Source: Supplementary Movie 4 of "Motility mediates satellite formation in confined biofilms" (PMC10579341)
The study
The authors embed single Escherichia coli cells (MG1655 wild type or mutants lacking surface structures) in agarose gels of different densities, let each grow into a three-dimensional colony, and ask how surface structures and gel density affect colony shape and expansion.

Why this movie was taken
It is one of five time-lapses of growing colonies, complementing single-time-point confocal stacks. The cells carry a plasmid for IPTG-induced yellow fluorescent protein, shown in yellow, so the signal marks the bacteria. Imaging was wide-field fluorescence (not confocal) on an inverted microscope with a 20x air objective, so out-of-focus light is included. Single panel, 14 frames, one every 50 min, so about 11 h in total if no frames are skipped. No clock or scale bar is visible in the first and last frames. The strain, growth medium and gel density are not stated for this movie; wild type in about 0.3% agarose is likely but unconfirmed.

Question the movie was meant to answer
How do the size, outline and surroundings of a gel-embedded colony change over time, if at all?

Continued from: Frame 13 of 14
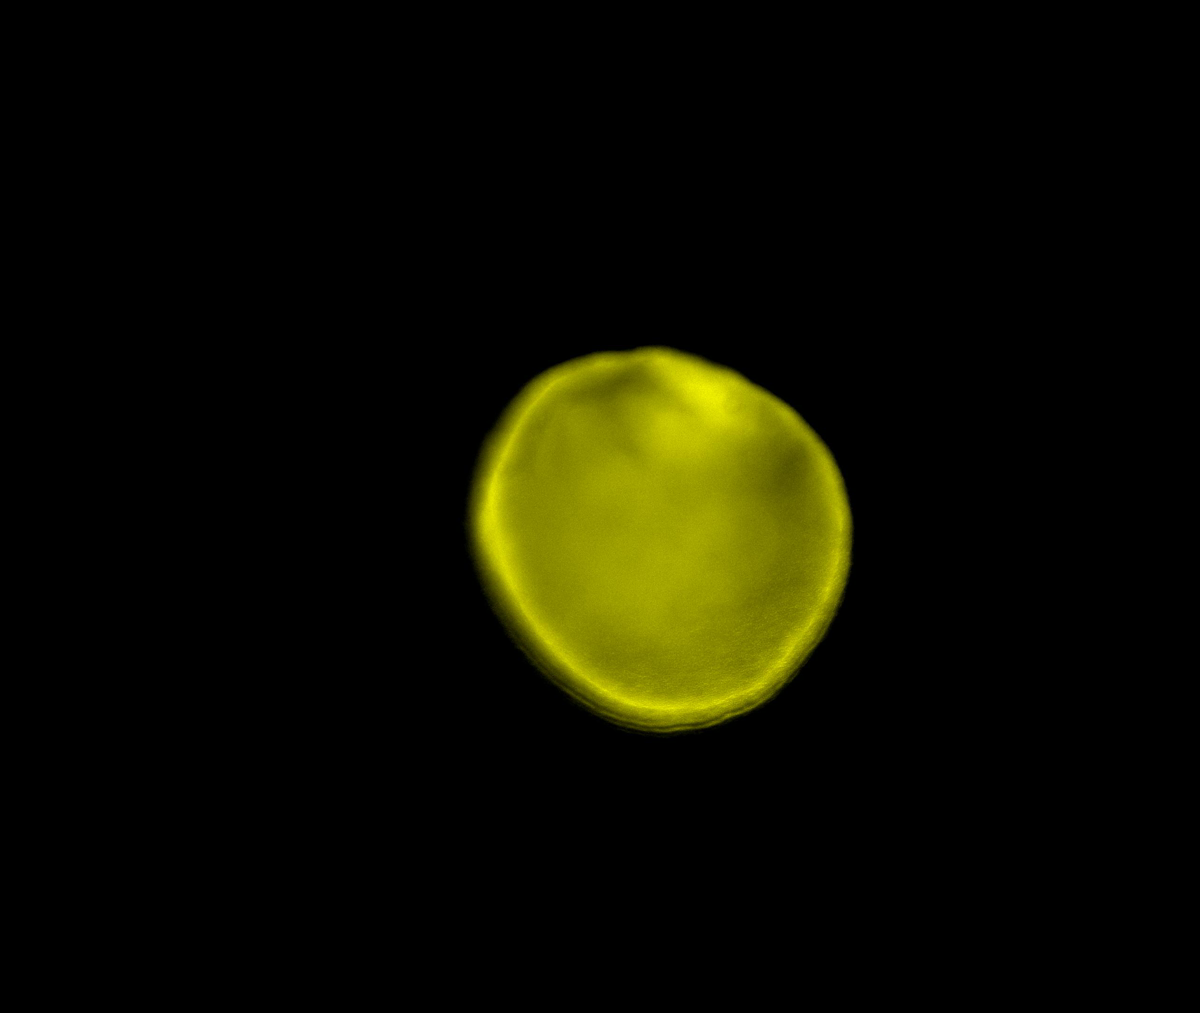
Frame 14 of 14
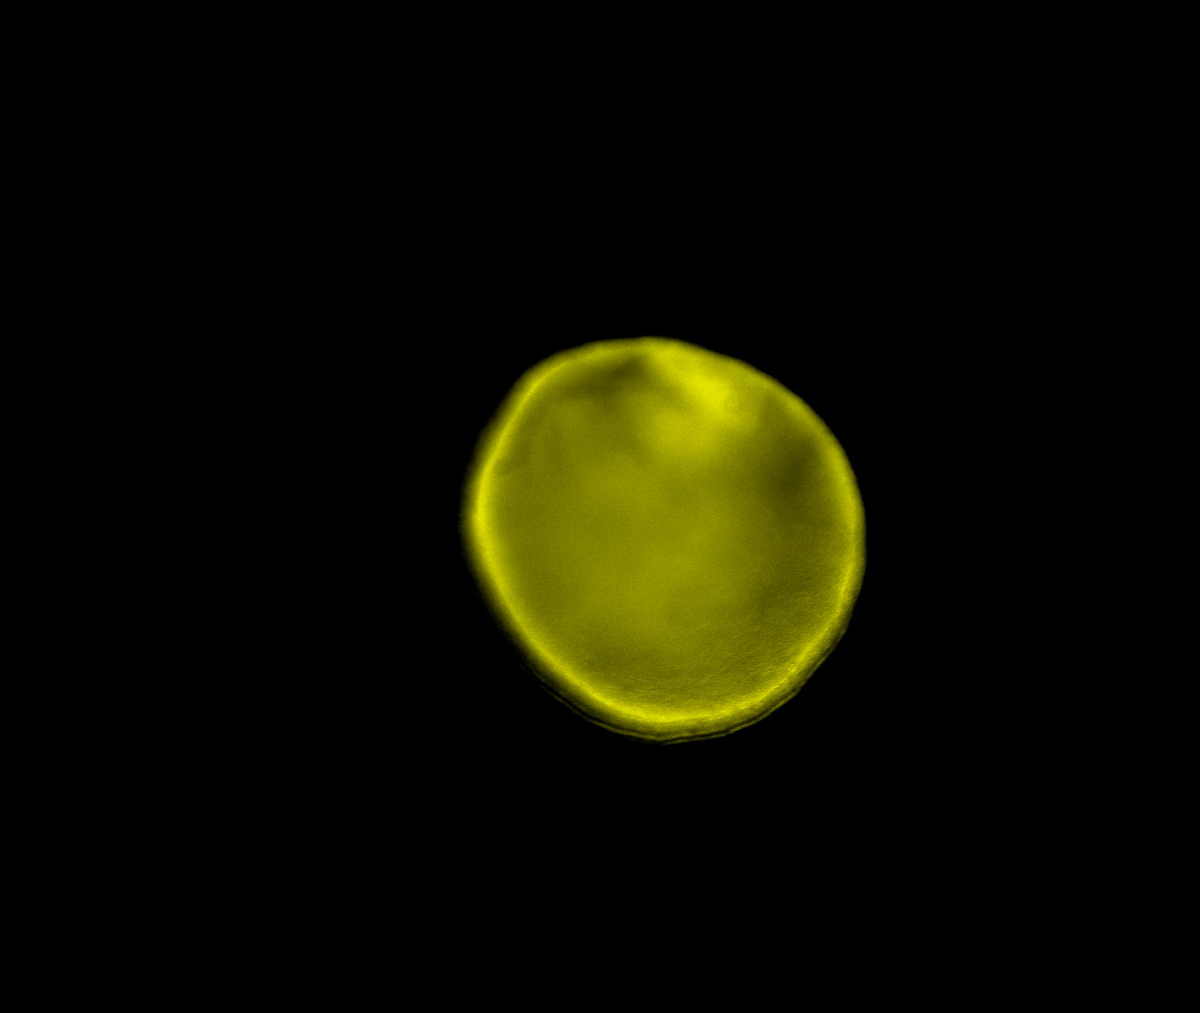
The colony is still growing at the end, as one packed mass. It widened about 1.05-fold in 50 min, a little under 1.2-fold in volume if depth kept pace. Its edge advanced about a quarter less than the recent average, the smallest step so far, so supply or gel resistance may be starting to slow the front, although one interval and a changed display level leave this uncertain. Volume doubling has stretched from perhaps half an hour early on to nearly four hours. A dividing layer about as thin as the YFP-rich rim could sustain this advance, though interior growth cannot be excluded.

YFP dimmed further in the interior relative to the rim, again fitting starved cells or oxygen-limited maturation, with scattering and display black level still possible. The patch at the old breakout stays bright while the rest of the interior fades. At the lower edge, a thin outer band followed the front outward, now set off by a clearer dark gap. This could be a cell sheet splitting the gel just ahead of the bulk, or an edge at another depth, refracted or out of register with the bulk.

The outline keeps slightly flattened flanks, but no new lobe or spreading halo appears. Growth against the gel therefore outweighs any visible dispersal here. Whether adhesion or simply confinement by the gel holds the cells together remains open without the strain and gel density.

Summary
Bacteria descended from one gel-trapped E. coli cell stay together as a packed colony whose growth displaces the agarose around it. At time 0 the colony was compact and egg-shaped. By 100 min it had rounded and a side lobe was visible off its narrow end, probably where the gel opened locally. The main body then filled in around the lobe: a broad bridge joined them by 200 min, the lobe was nearly engulfed by 400 min, and the outline was nearly smooth by 500 min. A tapered end and a lateral corner also proved temporary. The edge advanced fastest in the first 150 min, then fairly steadily, with its smallest step at the end, so relative growth fell and estimated volume doubling lengthened from perhaps half an hour to nearly four hours. From about 400 min expansion was lopsided, one flank gaining more than the other. Over the same period YFP increasingly marked the rim and the old breakout while the rest of the interior dimmed, consistent with well-supplied cells around starved or oxygen-poor ones, though the movie does not show which cells divide. At 650 min the colony was still expanding.

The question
The movie answers this partly. Size is clear: the colony widened about seven- to eightfold between frames 1 and 14, with an edge advance that declined only slowly. Outline is also clear: an egg became nearly round in projection, a lobe was visible in frame 3, bridged in frame 5, nearly absorbed in frame 9 and merged in frame 11, leaving slightly flattened flanks in frame 14. The surroundings are less certain. No halo or satellite colonies appear, but nearly every frame has its dim background set to zero. Only frame 4 keeps it, and there the glow ends close to the colony with no broad halo. Sparse swimmers could still be missed, and the gel itself is unlabelled. With strain and gel density unstated, and depth unmeasured, the movie cannot assign causes.

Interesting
First, the breakout never became an escape route, as its tip lagged while the flanks caught up; in two companion movies side lobes still protrude at the end. A local gel fracture may have relieved pressure, after which growth evened out. I am confident that the lobe was absorbed, but not of when it first formed or why: its sharp base and thin neck in frame 3 are probably a product of background removal. Fluorescent beads in the gel would reveal fracture, and non-motile mutants would test swimming.

Second, YFP becomes rim-rich while the interior dims, except at the old breakout, which ends about 1.6 times as bright as the centre. Starvation or oxygen-limited YFP maturation could explain the dimming, and deeper stacking or better supply the bright patch. I am moderately sure of a real difference, because a rim also strengthens with time in the companion colonies, but scattering and display black level contribute. Confocal or light-sheet imaging of cleared colonies, with a growth reporter and an oxygen-independent fluorophore, would separate these.

Third, nested bands travel with the edge opposite the breakout, with a thin outer band separated by a dark gap in frame 14. Cell sheets may repeatedly split the gel ahead of the bulk. Confidence is low, since overlapping or refracting edges could mimic them; confocal time-lapse with labelled agarose would decide.

